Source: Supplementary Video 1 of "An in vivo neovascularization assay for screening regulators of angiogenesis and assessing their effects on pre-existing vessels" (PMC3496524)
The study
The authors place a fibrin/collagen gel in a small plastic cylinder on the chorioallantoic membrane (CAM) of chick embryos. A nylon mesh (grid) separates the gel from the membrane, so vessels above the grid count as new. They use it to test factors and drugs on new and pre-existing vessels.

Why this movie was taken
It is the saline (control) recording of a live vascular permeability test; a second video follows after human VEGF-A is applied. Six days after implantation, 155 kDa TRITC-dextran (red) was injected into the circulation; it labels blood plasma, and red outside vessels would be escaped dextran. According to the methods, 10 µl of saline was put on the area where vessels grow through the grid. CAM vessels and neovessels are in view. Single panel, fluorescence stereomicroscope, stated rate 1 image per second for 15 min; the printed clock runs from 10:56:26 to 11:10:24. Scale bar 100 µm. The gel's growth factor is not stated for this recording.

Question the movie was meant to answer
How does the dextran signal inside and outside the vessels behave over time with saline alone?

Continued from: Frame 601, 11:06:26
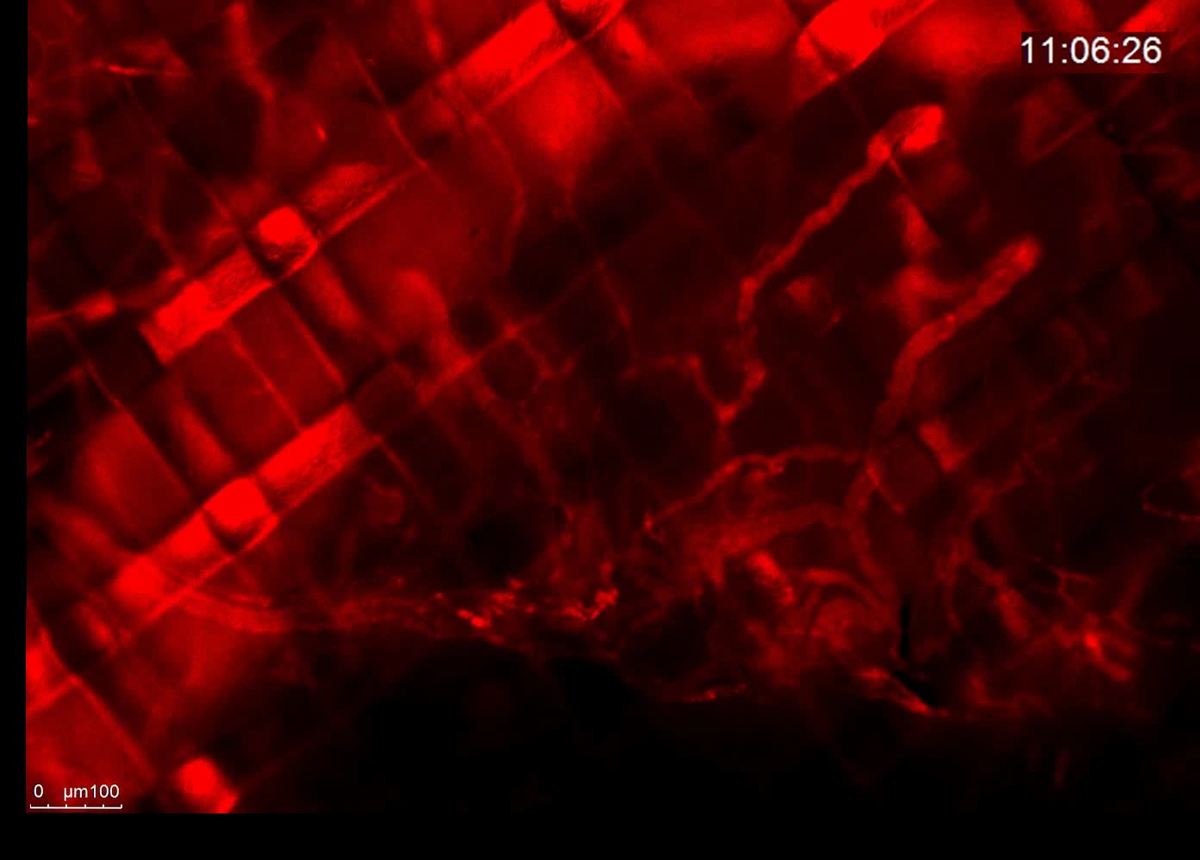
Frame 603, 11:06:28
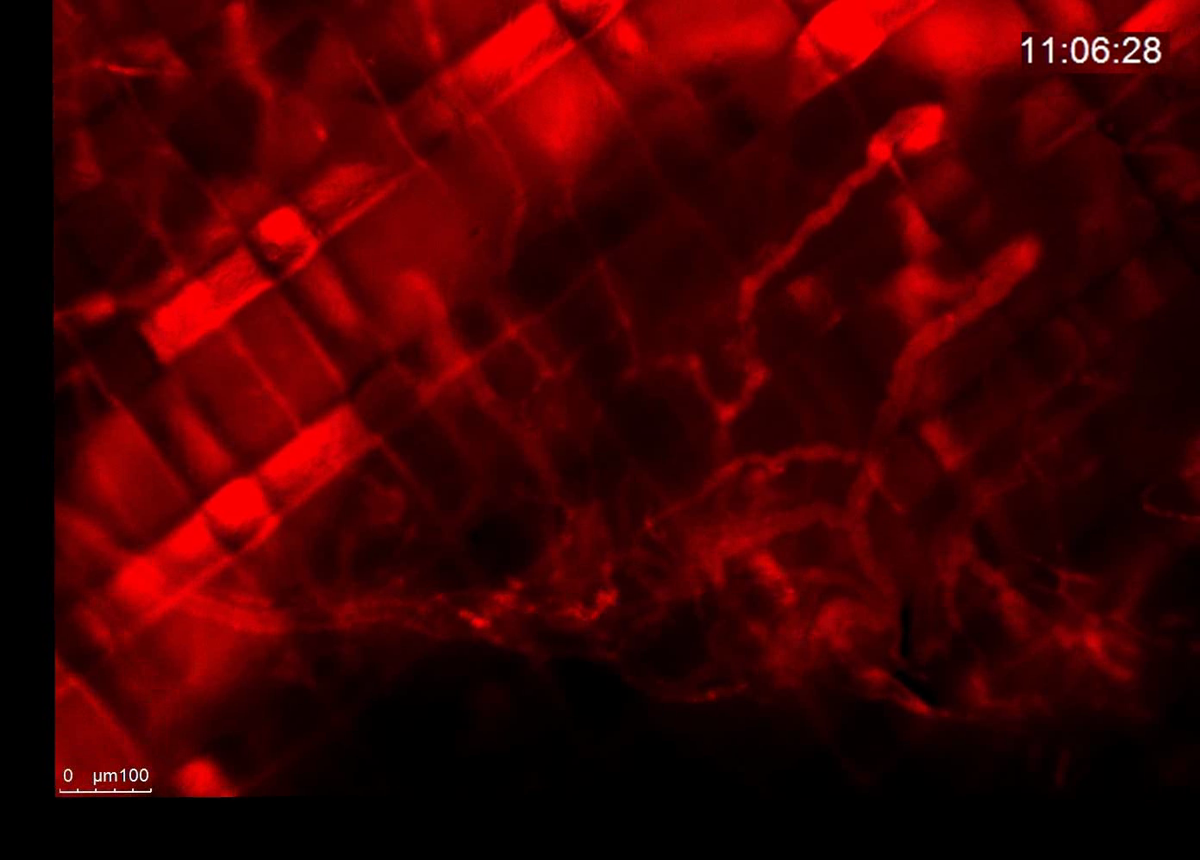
The quiet spell ends: the membrane, neovessels and mesh jolt together by roughly 35 µm within two seconds. The last small jolt came only about 30 seconds earlier, and the larger ones so far have been separated by anything from a few seconds to about two minutes. That irregular spacing gives no sign of a steady rhythm. Bird amnion is reported to contract about 25 times a minute (PMC9574641), close to the interval between frames here, so its beat could not be followed reliably; bouts of embryo movement remain likely for the larger jolts, without proof.

The neovessel walls show no sign of giving way to this movement. The winding vessel and the arched vessel stay well defined and filled with dextran on the same courses. The wide neighbour, the fine vessels of the tangle and the bright points soften slightly, which fits a small depth change, not lost plasma. The broad vessel by the lower mesh strand keeps its paired margins, and the haze beside it does not spread. Bright tissue lost at the field's edge has only moved out of view. Two seconds cannot test slow seepage.

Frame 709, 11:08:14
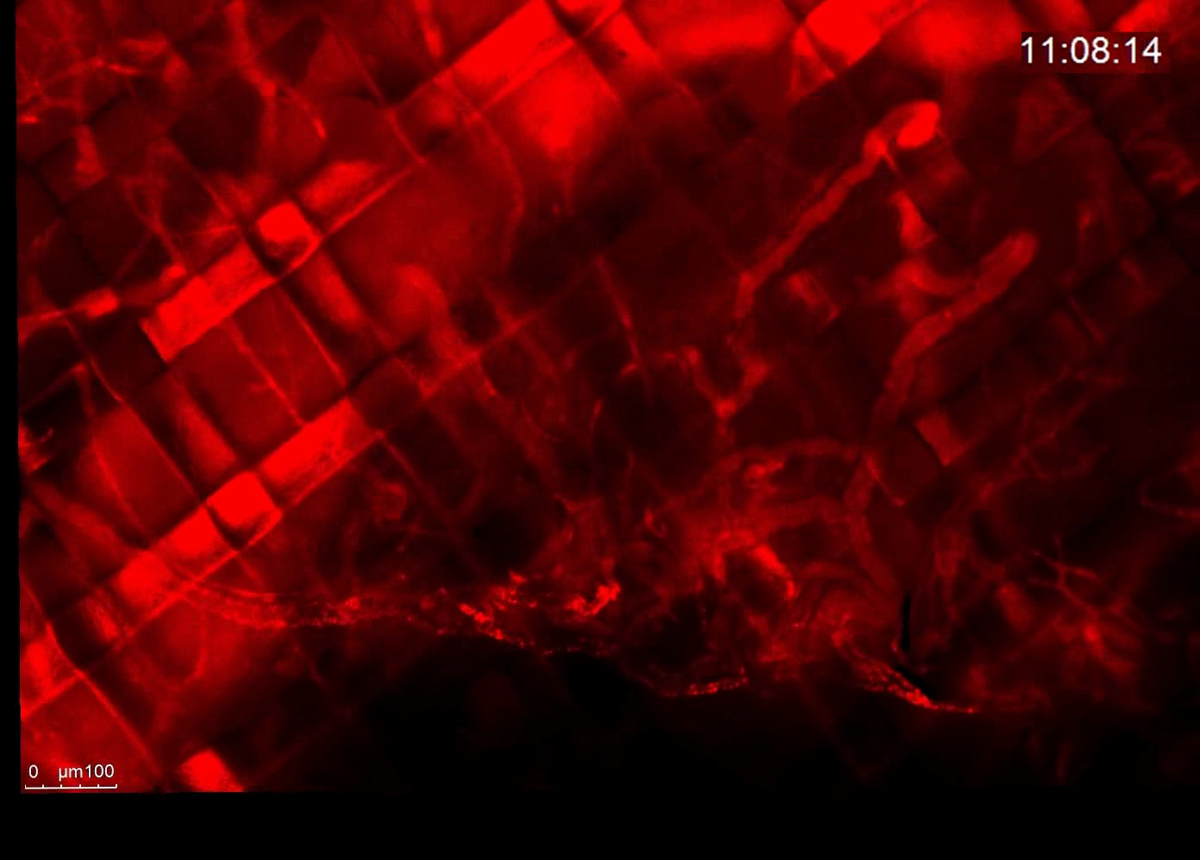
The tangled base and its bright points keep gaining dextran signal, while the haze around the broad vessel by the lower mesh strand does not. After a quick return the membrane lies almost still for about a minute, to 11:07:38, then jolts briefly by 20–30 µm at 11:07:40 and 11:07:48. During the still minute the dark tissue is level and the broad vessel's haze neither widens nor brightens, while the tangle gains a few percent. Over the whole interval the tangle rises by about 15% and the cluster of bright points by about a quarter, compared with about 10% in the dark tissue. Slow, local escape or uptake fits this better than a general opening of the walls.

By this frame the preparation has shifted again by about 20 µm. The mesh and the broad vessel's margins sharpen, and a thin curved branch stands out within the haze, while the winding and arched vessels look wider and softer, which is probably defocus, not dilation.

Bright points now bead the broad vessel's margins and the tissue's lower edge. Sharper focus probably reveals the beading there, but it does not explain the steady growth of the cluster nearer the tangle. Compact and fixed, these fit dextran held in cells or trapped at the wall.

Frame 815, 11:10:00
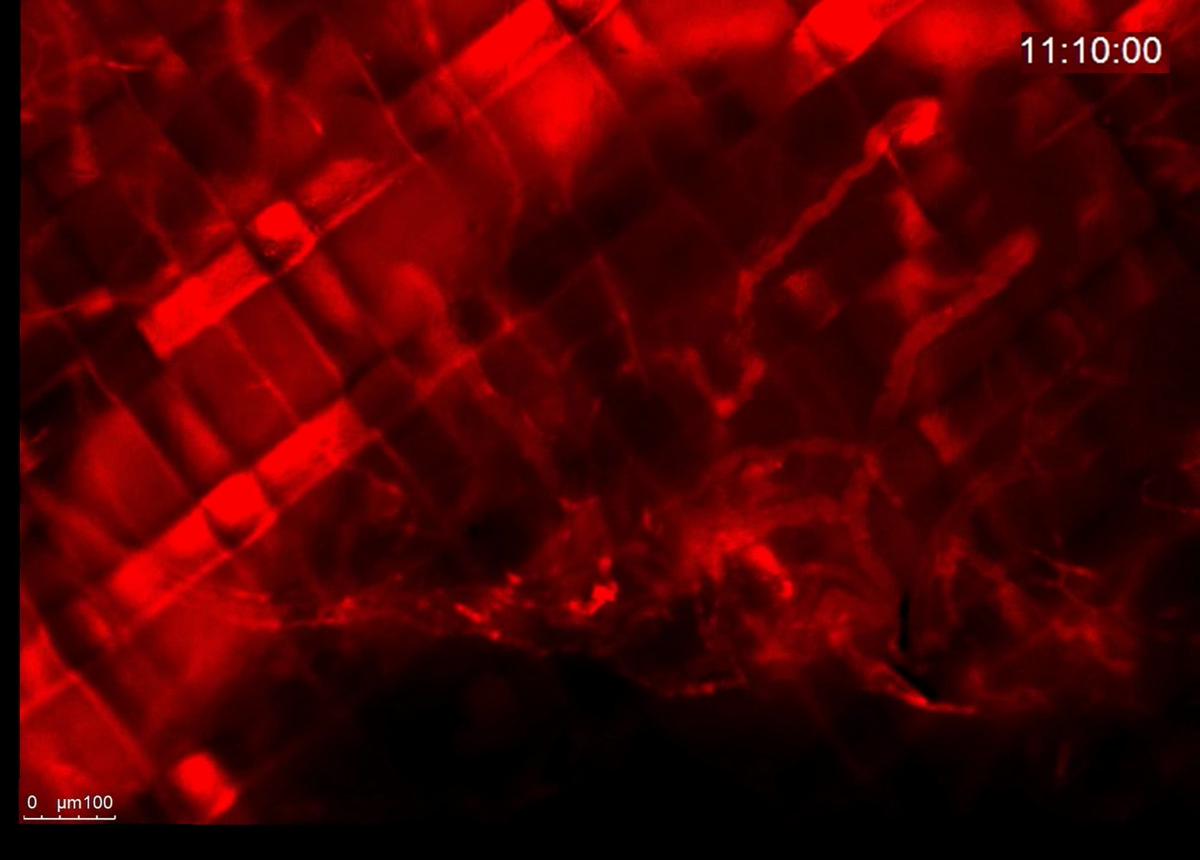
The tangled neovessels go on accumulating dextran signal near the end of the saline recording, while most other vessels stay well bounded. Between the start and end of this interval the tangle brightens by about 15% against about 10% for the dark tissue, and its bright patch covers a larger area. The compact cluster beside it also enlarges. A slow, patchy rise of this kind fits gradual escape through immature walls, or tracer caught by cells there, though blur from bright deposits below focus could add to it.

Movement continues: the preparation jumps by about 60 µm at 11:08:36 and about 40 µm at 11:08:42, then by some 25 µm at 11:08:52 and 11:09:34–11:09:40, with half a minute of stillness between. In that still spell the tangle hardly changes, so the gain is slow.

The beaded margins of the broad vessel soften and the curved branch beside it melts into the haze; the mesh loses sharpness there too, so tissue has probably changed depth. That patch does not become steadily brighter. The winding vessel narrows back to a crisp line, supporting defocus over dilation in the last note.

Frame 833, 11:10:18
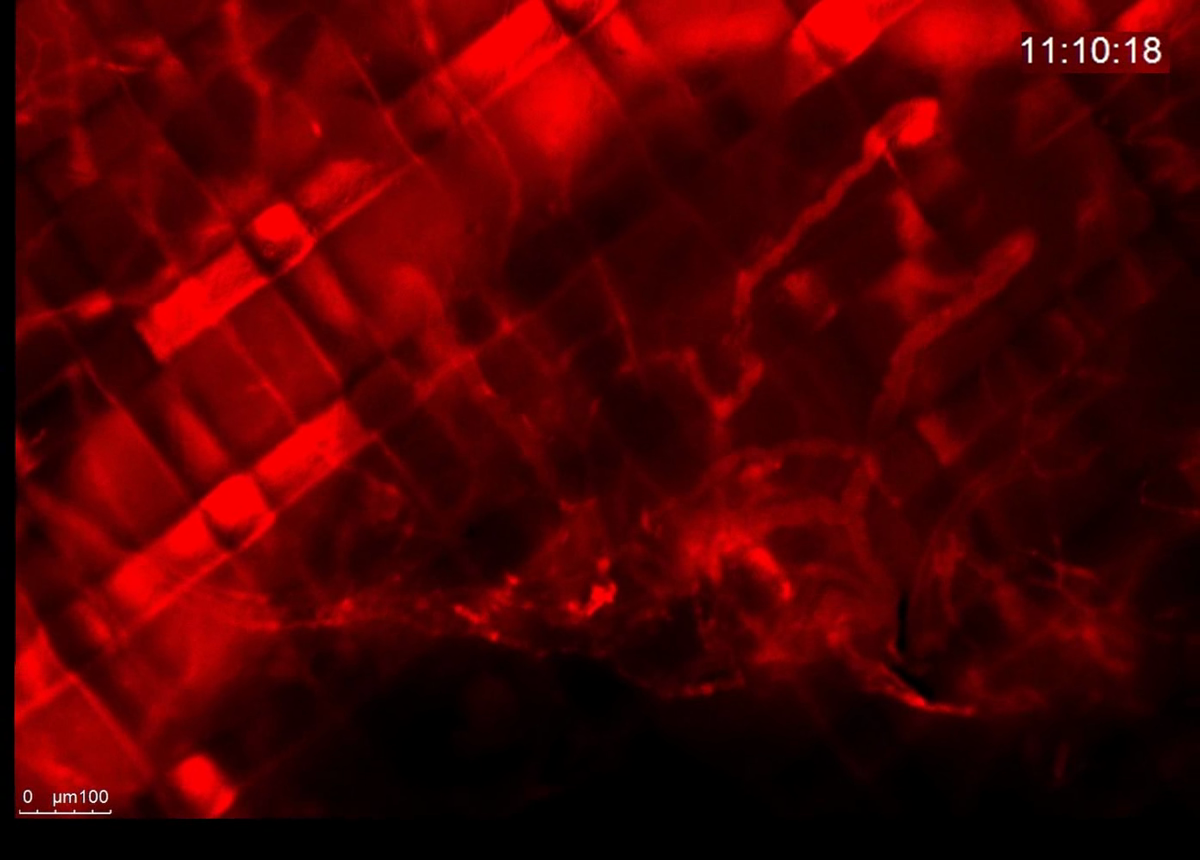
The membrane makes another brief lurch, and the neovessels come through it with their dextran pattern unchanged. By 11:10:02 vessels and mesh have moved together by roughly 55 µm; within about four seconds they are back within 10 µm or so of their earlier position and stay there. It comes about 20 seconds after the last small jolts, adding to a series of irregular movements; embryo movement is likely, but neither embryo nor amnion is in view.

During the lurch the beaded vessel by the lower mesh strand dissolves into a veil, but the nylon blurs too, so the veil is not escaped tracer. The same bright points then return in place. They are fixed deposits or bends, not drifting plasma.

The bright haze at the tangle also returns to the same place with the same brightness, so it is a lasting local accumulation and not a product of this jolt. The tissue around the winding vessel stays darker than the vessel itself, with no halo. Nearly fourteen minutes in, any escape of tracer in saline is slow and confined to a few places.

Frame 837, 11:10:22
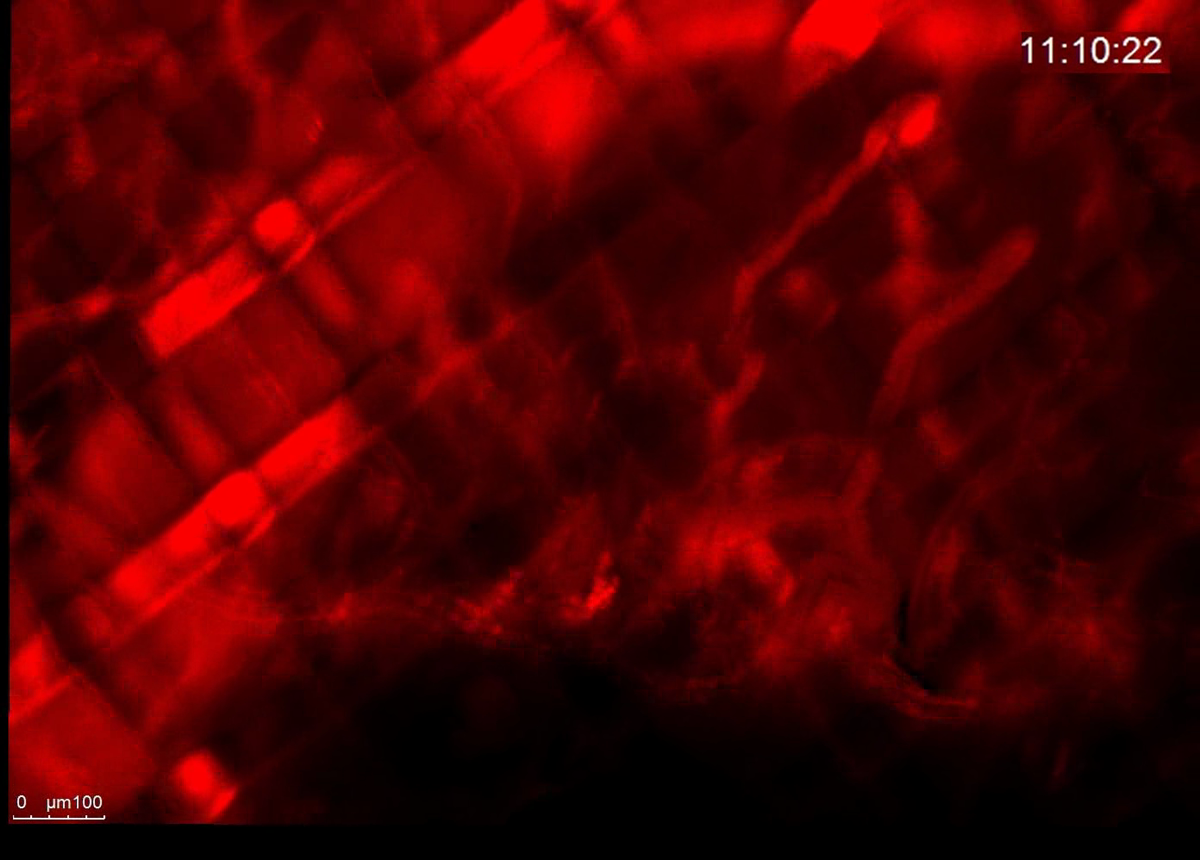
The membrane starts another small movement as the recording ends, and its neovessels still appear to hold their dextran. It lies almost still until 11:10:20, then vessels and mesh shift together by roughly 10 µm. The blur has a direction: nylon edges and the straight stretch of the winding vessel, which lie along the movement, stay sharp, while crossing fibres, small bends and bright points smear. The tissue was therefore probably moving during the exposure, so the veil over the tangle in this frame is not newly escaped plasma. Some uneven softening earlier put down to tilt or depth may have had this cause too.

This small motion comes 20 seconds after a lurch, in keeping with the irregular movement seen throughout. Its source is not visible.

Over about 14 minutes with saline, the winding vessel and wide neighbour stay filled and clearly bounded, while the tangle and the large mesh opening have gained signal beyond the general brightening. Whether that gain is tracer outside the wall, tracer held in cells, or blur from either, stays unresolved.

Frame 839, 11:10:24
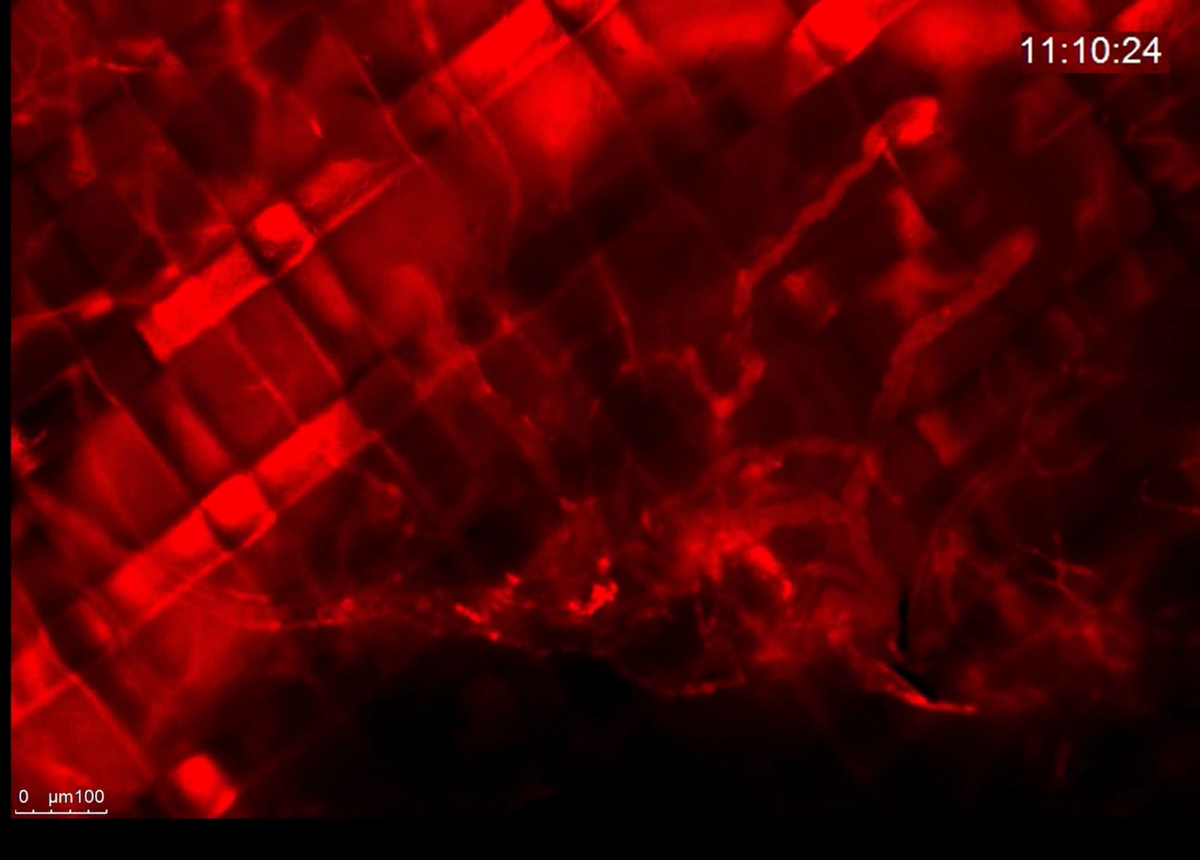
The membrane nearly comes to rest again, and most of its neovessels end the recording still visibly holding dextran. Within two seconds, with a residual shift of only about 5–10 µm, the crossing nylon fibres, the winding vessel's bends and the bright points all sharpen together. Structures at different depths recovering at once supports movement during the previous exposure, and the clearing of that veil confirms it was not escaped plasma.

The arched vessel, the thin branch from the winding vessel's loop and the broad vessel's paired margins reappear on their earlier courses, so this is neither new growth nor refilling. The bright points and the haze at the tangle return in place, brighter than at the start.

With saline, then, dextran shows no fast or general escape over 14 minutes, and junctions in most vessels probably stayed largely closed despite repeated movement. At the tangle and in one large mesh opening the signal rose more than in equally bright tissue elsewhere, and partly while the preparation was still. Slow local leak or uptake of tracer is likely there. The general brightening of vessels and tissue cannot be read as leak, because it came largely with movement and includes the vessels themselves.

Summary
New vessels had grown through the nylon mesh and were open to the circulation, since 155 kDa dextran filled winding, branching tubes from the first frame (10:56:26). The winding vessel, its looped end and the wide neighbour kept their courses to 11:10:24, and branches that appeared later came into focus and did not grow.

The signal did not stay constant. The whole field brightened over the recording: dark tissue roughly doubled and vessels rose by about half or more. Little of this happened while the preparation was still, and most came with movement, including a sudden uniform rise at 11:04:18 that faded within half a minute. On top of it, the tangled base, a cluster of compact bright points beside it and one large mesh opening gained signal. The tangle rose more than twice as much as tissue of equal starting brightness elsewhere.

The membrane, vessels and mesh jolted together many times, with the largest swings, about 80–120 µm, at 10:59:16, 11:02:22 and 11:02:46. The veils that came with jolts cleared within seconds, so they were blur and not leaked dextran.

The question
Largely answered. Inside the vessels, dextran remained visible throughout. Outside, there was no fast or general escape: no halo spread around clear vessels, and in the calm spells the dark tissue stayed level. There was probably slow, local accumulation. From 11:00:24 to 11:01:06 the tangle gained about 13% and the mesh opening about 8% while reference tissue did not change, and a similar local gain came from 11:03:48 to 11:04:16. Small depth changes, and blur from bright deposits, could account for part of it. The moment of saline application is not identifiable, so no before/after comparison is possible.

The VEGF-A recording shows what strong leak looks like in the same field. Bright halos spread from several neovessels within about 100 seconds, merged within minutes and filled most of the field by the end. In the tangle region, very bright signal covered about 35,000 µm² after 200 seconds of that recording, against about 900 µm² after 14 minutes of saline. The VEGF-A recording starts brighter, and both clocks begin at 10:56:26, so the gap between them is unknown. In other work on chick membranes, saline controls showed no significant leak of 158 kDa dextran over three hours (PMC3315578).

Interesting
First, the jolts are irregular, separated by a few seconds to about two minutes, with no steady rhythm. Bouts of embryo movement could cause them; I am moderately confident. Bird amnion is reported to contract about 25 times a minute (PMC9574641), too fast to follow reliably at two seconds between frames. Filming embryo and amnion alongside the vessels at a higher rate would test it.

Second, the compact bright points grow and keep their places through jolts and focus changes. They could be dextran taken up by endothelial or perivascular cells, or trapped at immature walls. I am fairly confident that the cluster by the tangle really gains signal, and unsure of its nature. Confocal time series with endothelial, macrophage and lysosome markers would test uptake.

Third, wide vessels show brighter margins and a dim core. Red cells may be travelling centrally and excluding dextran, which would imply flow, or tracer may coat the wall. I lean weakly toward the first. High-speed imaging of labelled red cells, with optical sections, would separate them.

